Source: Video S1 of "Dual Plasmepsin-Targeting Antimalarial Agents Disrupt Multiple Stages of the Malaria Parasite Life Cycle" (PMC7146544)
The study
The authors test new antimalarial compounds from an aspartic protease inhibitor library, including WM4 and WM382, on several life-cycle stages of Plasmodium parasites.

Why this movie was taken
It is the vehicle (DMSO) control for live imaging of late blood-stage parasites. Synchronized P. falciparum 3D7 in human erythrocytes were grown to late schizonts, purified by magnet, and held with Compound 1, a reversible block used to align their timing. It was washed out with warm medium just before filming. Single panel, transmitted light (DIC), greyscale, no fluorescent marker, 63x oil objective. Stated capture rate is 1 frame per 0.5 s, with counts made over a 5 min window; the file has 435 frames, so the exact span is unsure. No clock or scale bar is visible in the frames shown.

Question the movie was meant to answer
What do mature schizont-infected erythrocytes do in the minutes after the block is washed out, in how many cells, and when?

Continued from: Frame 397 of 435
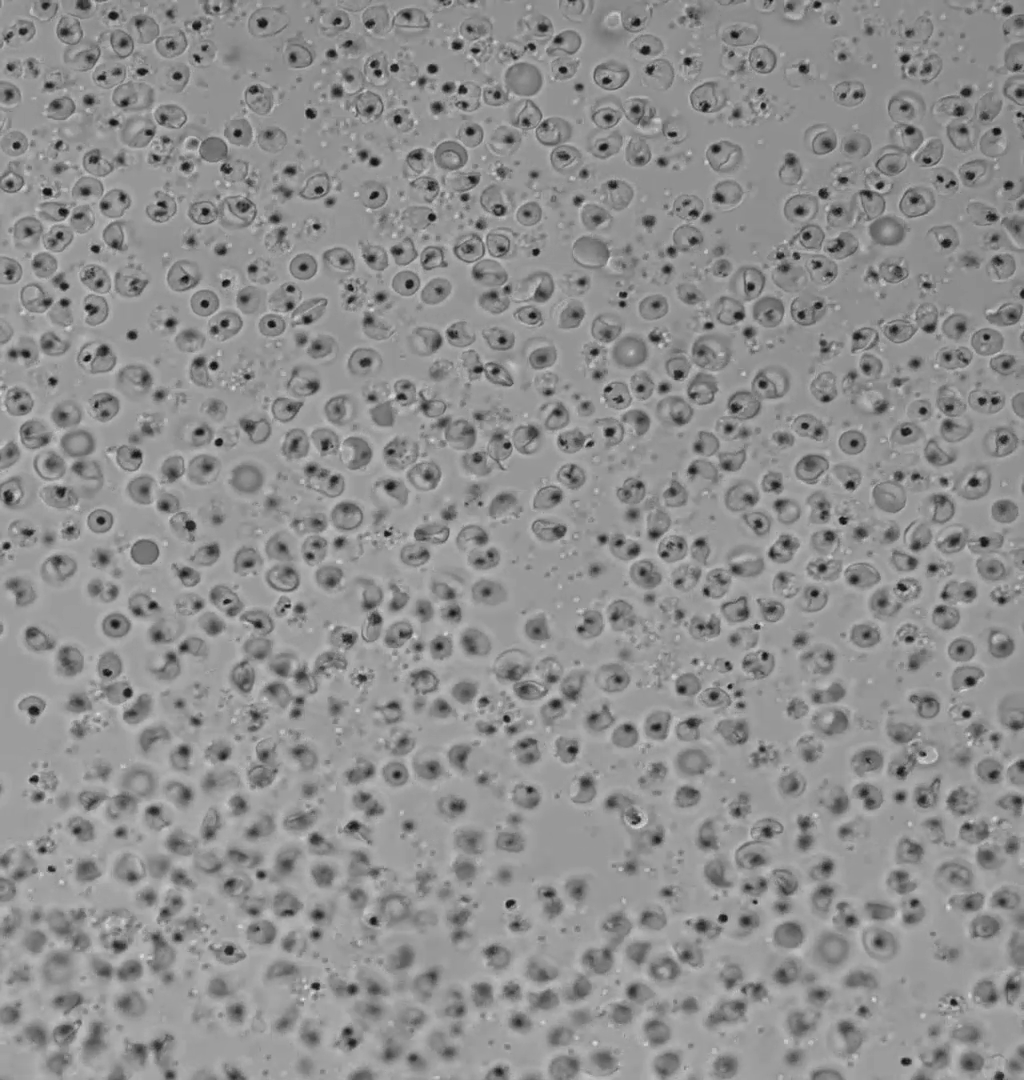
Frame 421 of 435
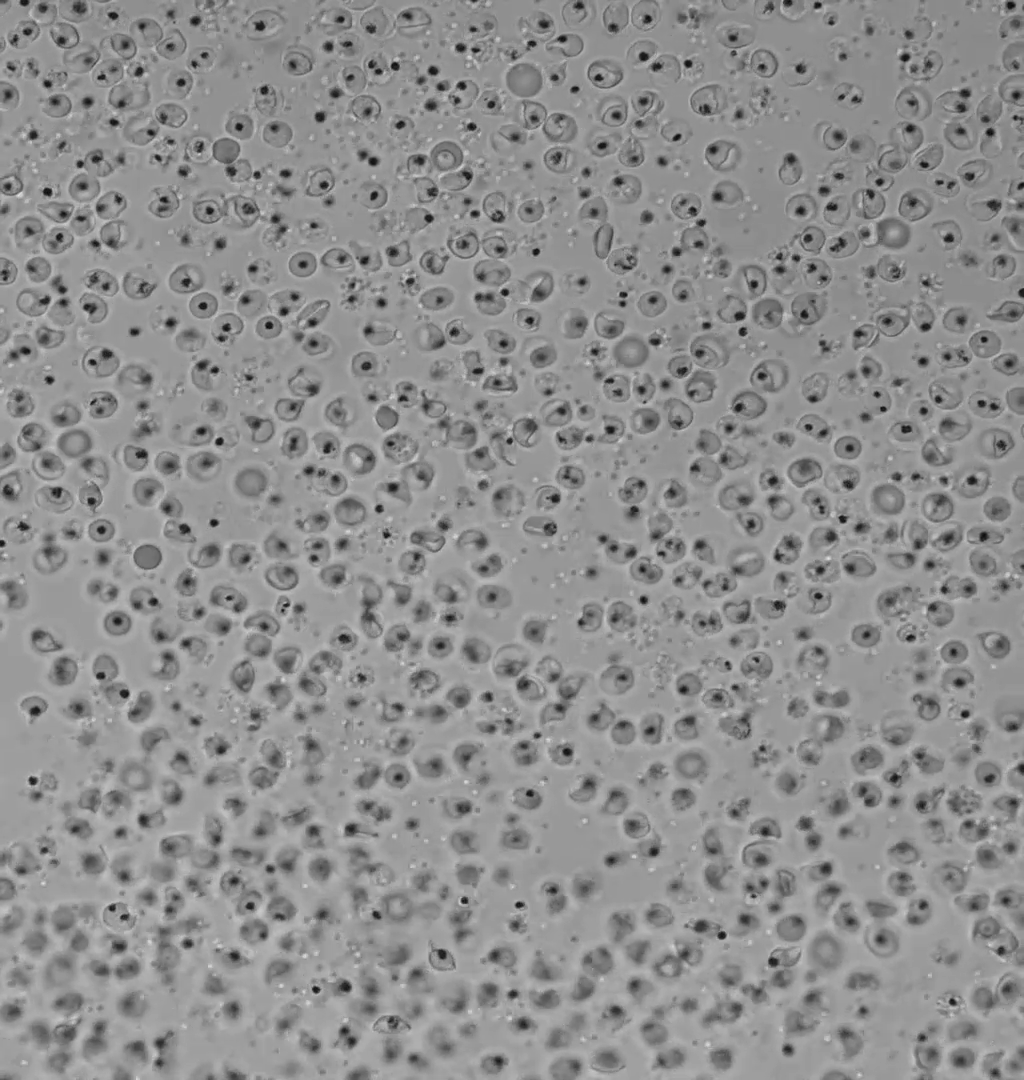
Egress is sparse: most schizonts stay closed over these 12 seconds at the stated rate, with one probable abrupt release. In the upper left, pigment and bright granules appear from one frame to the next, much faster than settling cells come into focus, so a parasite probably burst there; its parent cell is not distinct. The knobbly cluster near the right margin still keeps its merozoites around the pigment, so adhesion or a retained membrane continues to hold it. In the lower left, a blurred pigmented body sharpens into a granular cluster, so it is only a possible rupture.

Settling dominates. A closed cell with two haemozoin masses lands over an older merozoite cluster within about 4 to 6 seconds, partly hiding it. A pointed, pigmented cell and other folded ones arrive in the lower field, adding unruptured schizonts.

In the upper field, the smooth erythrocyte tips edge-on again about midway through and this time stays there, supporting mechanical tilting over merozoite attack. Another, at upper left, shifts sideways as a settling cell resolves beside it, but stays round. No merozoite entry is evident.

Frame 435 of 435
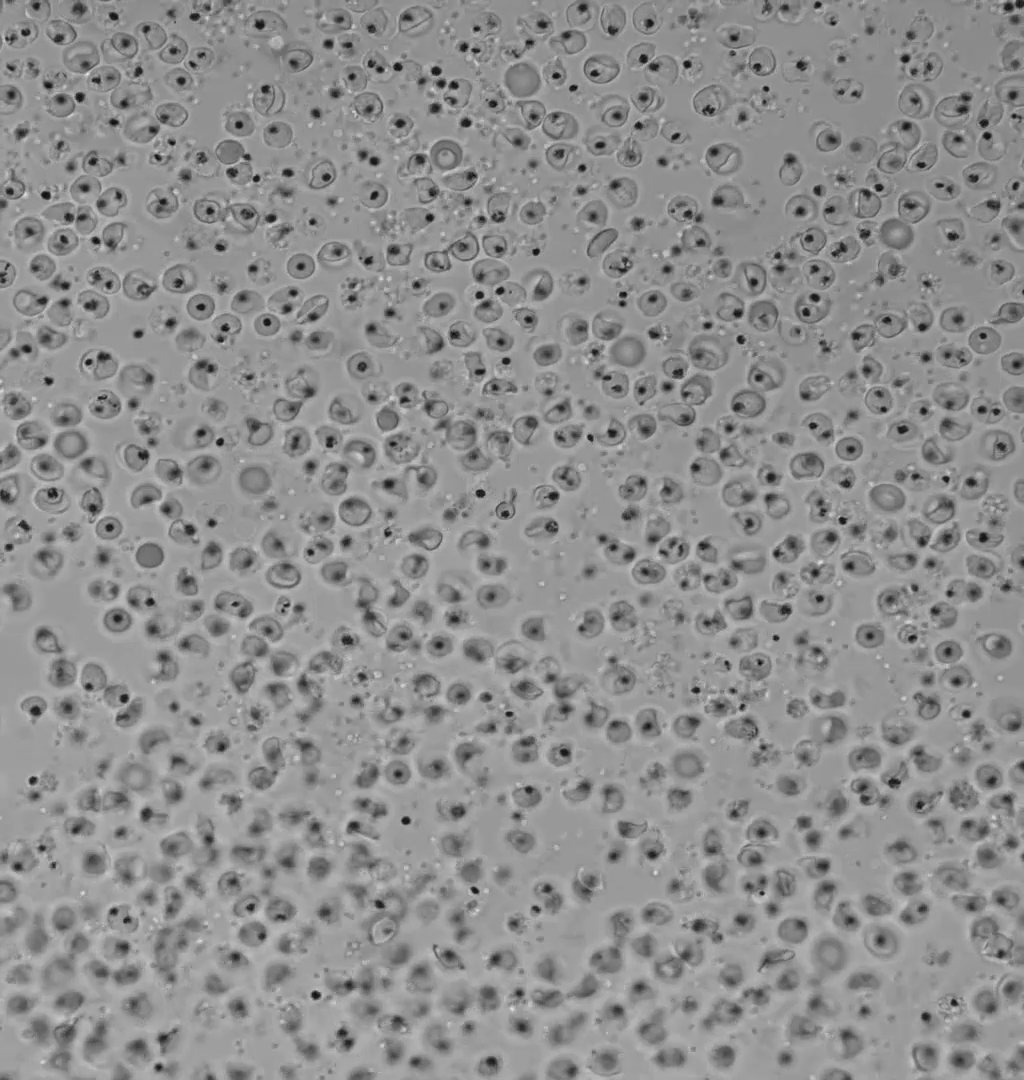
Egress continues to the end of the film. Over these last 7 seconds, right of centre below mid-field, a rounded, pigmented cell disappears and bright merozoites spray around a displaced haemozoin core within about two frames, beside a granular cell that stays in place. Another schizont, in the upper right, probably ruptured too, leaving granules where a pigmented cell sat. The knobbly cluster near the right margin still holds its merozoites together.

Settling continues: a pigmented cell and free haemozoin arrive just left of mid-field within about 2 seconds. The two-pigment and pointed cells that landed earlier lose sharpness, apparently sinking below focus, so releases in the lower field may be missed.

The edge-on smooth erythrocyte tips partly back to an oval; reversible tilting favours mechanical motion. No merozoite entry is evident.

Across about 217 seconds at the stated rate, schizonts ruptured abruptly but asynchronously and most stayed closed. That is consistent with PKG being active again after washout, with each parasite's maturity probably setting its timing, but the movie includes no still-blocked cells for comparison.

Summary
Each infected erythrocyte holds a segmented *P. falciparum* schizont whose merozoites must break the vacuole membrane and then the host membrane. In other work, PKG activates this programme through SUB1 and SERA6 (PMC3649973, PMC8167364); removing Compound 1 should release it. Times assume 0.5 s per frame.

At 0 s most schizonts were closed, though a few clusters were already open. Individual cells were bursting within the first 10 s, and by 92 s granules and exposed haemozoin were widespread. In clear bursts the enclosed parasite became a spray within one or two frames, about a second or less, often from a rosette, while neighbours stayed closed. Freed merozoites then separated slowly, over many seconds. Ruptures continued throughout, up to the last 4 s: about 40 could be picked out, roughly 14, 16 and 10 in successive thirds. This is a minimum, and the late fall may only reflect poorer focus.

A focus shift near 104 s, blur in the lower field afterwards and cells settling from the start make rates unreliable. Most cells were still closed at the end, and no merozoite visibly entered an erythrocyte.

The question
After washout, mature schizonts rupture and release merozoites, asynchronously and within minutes. The movie answers partly. What they do is clear: enclosed parasites became merozoite sprays from about 5 s to about 214 s, scattered across the field. When is only approximate, because the delay between washout and frame 1 and the true frame interval are unknown. How many is a lower bound: about 40 visible ruptures or probable ruptures among several hundred cells, a minority, but focus change and arriving cells corrupt both the count and its denominator. The movie alone cannot show that washout caused egress, since no cells held on Compound 1 appear, or identify this as the DMSO control.

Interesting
First, some granular clusters barely disperse. The knobbly one near the right margin kept its place and size from the first frame to the last, and another near the lower right did much the same. Retained membrane or adhesion could hold them; confident that they persist, unsure why. Membrane dyes and E64, which blocks host-membrane rupture while allowing vacuole rupture (PMC8167364), would separate stalled egress from sticky release.

Second, rosette duration varies: some opened after about 3 s, one after about 17 s, others lasted far longer, and one smooth schizont burst with no visible rosette. In other work, merozoites become suddenly more visible and mobile when the vacuole membrane breaks, before the host membrane ruptures (PMC8167364), so rosettes are probably that interval and the final membrane step may have its own variable delay; moderately sure, since some rosettes may be already open. Single-cell tracking with vacuole and erythrocyte membrane markers would test this.

Third, smooth erythrocytes beside released merozoites showed no visible entry. Depth mismatch, scarce targets or poorly competent merozoites could explain it; confident that none was seen, unsure why. Adding fresh labelled erythrocytes, imaging several depths and counting rings later would test it.

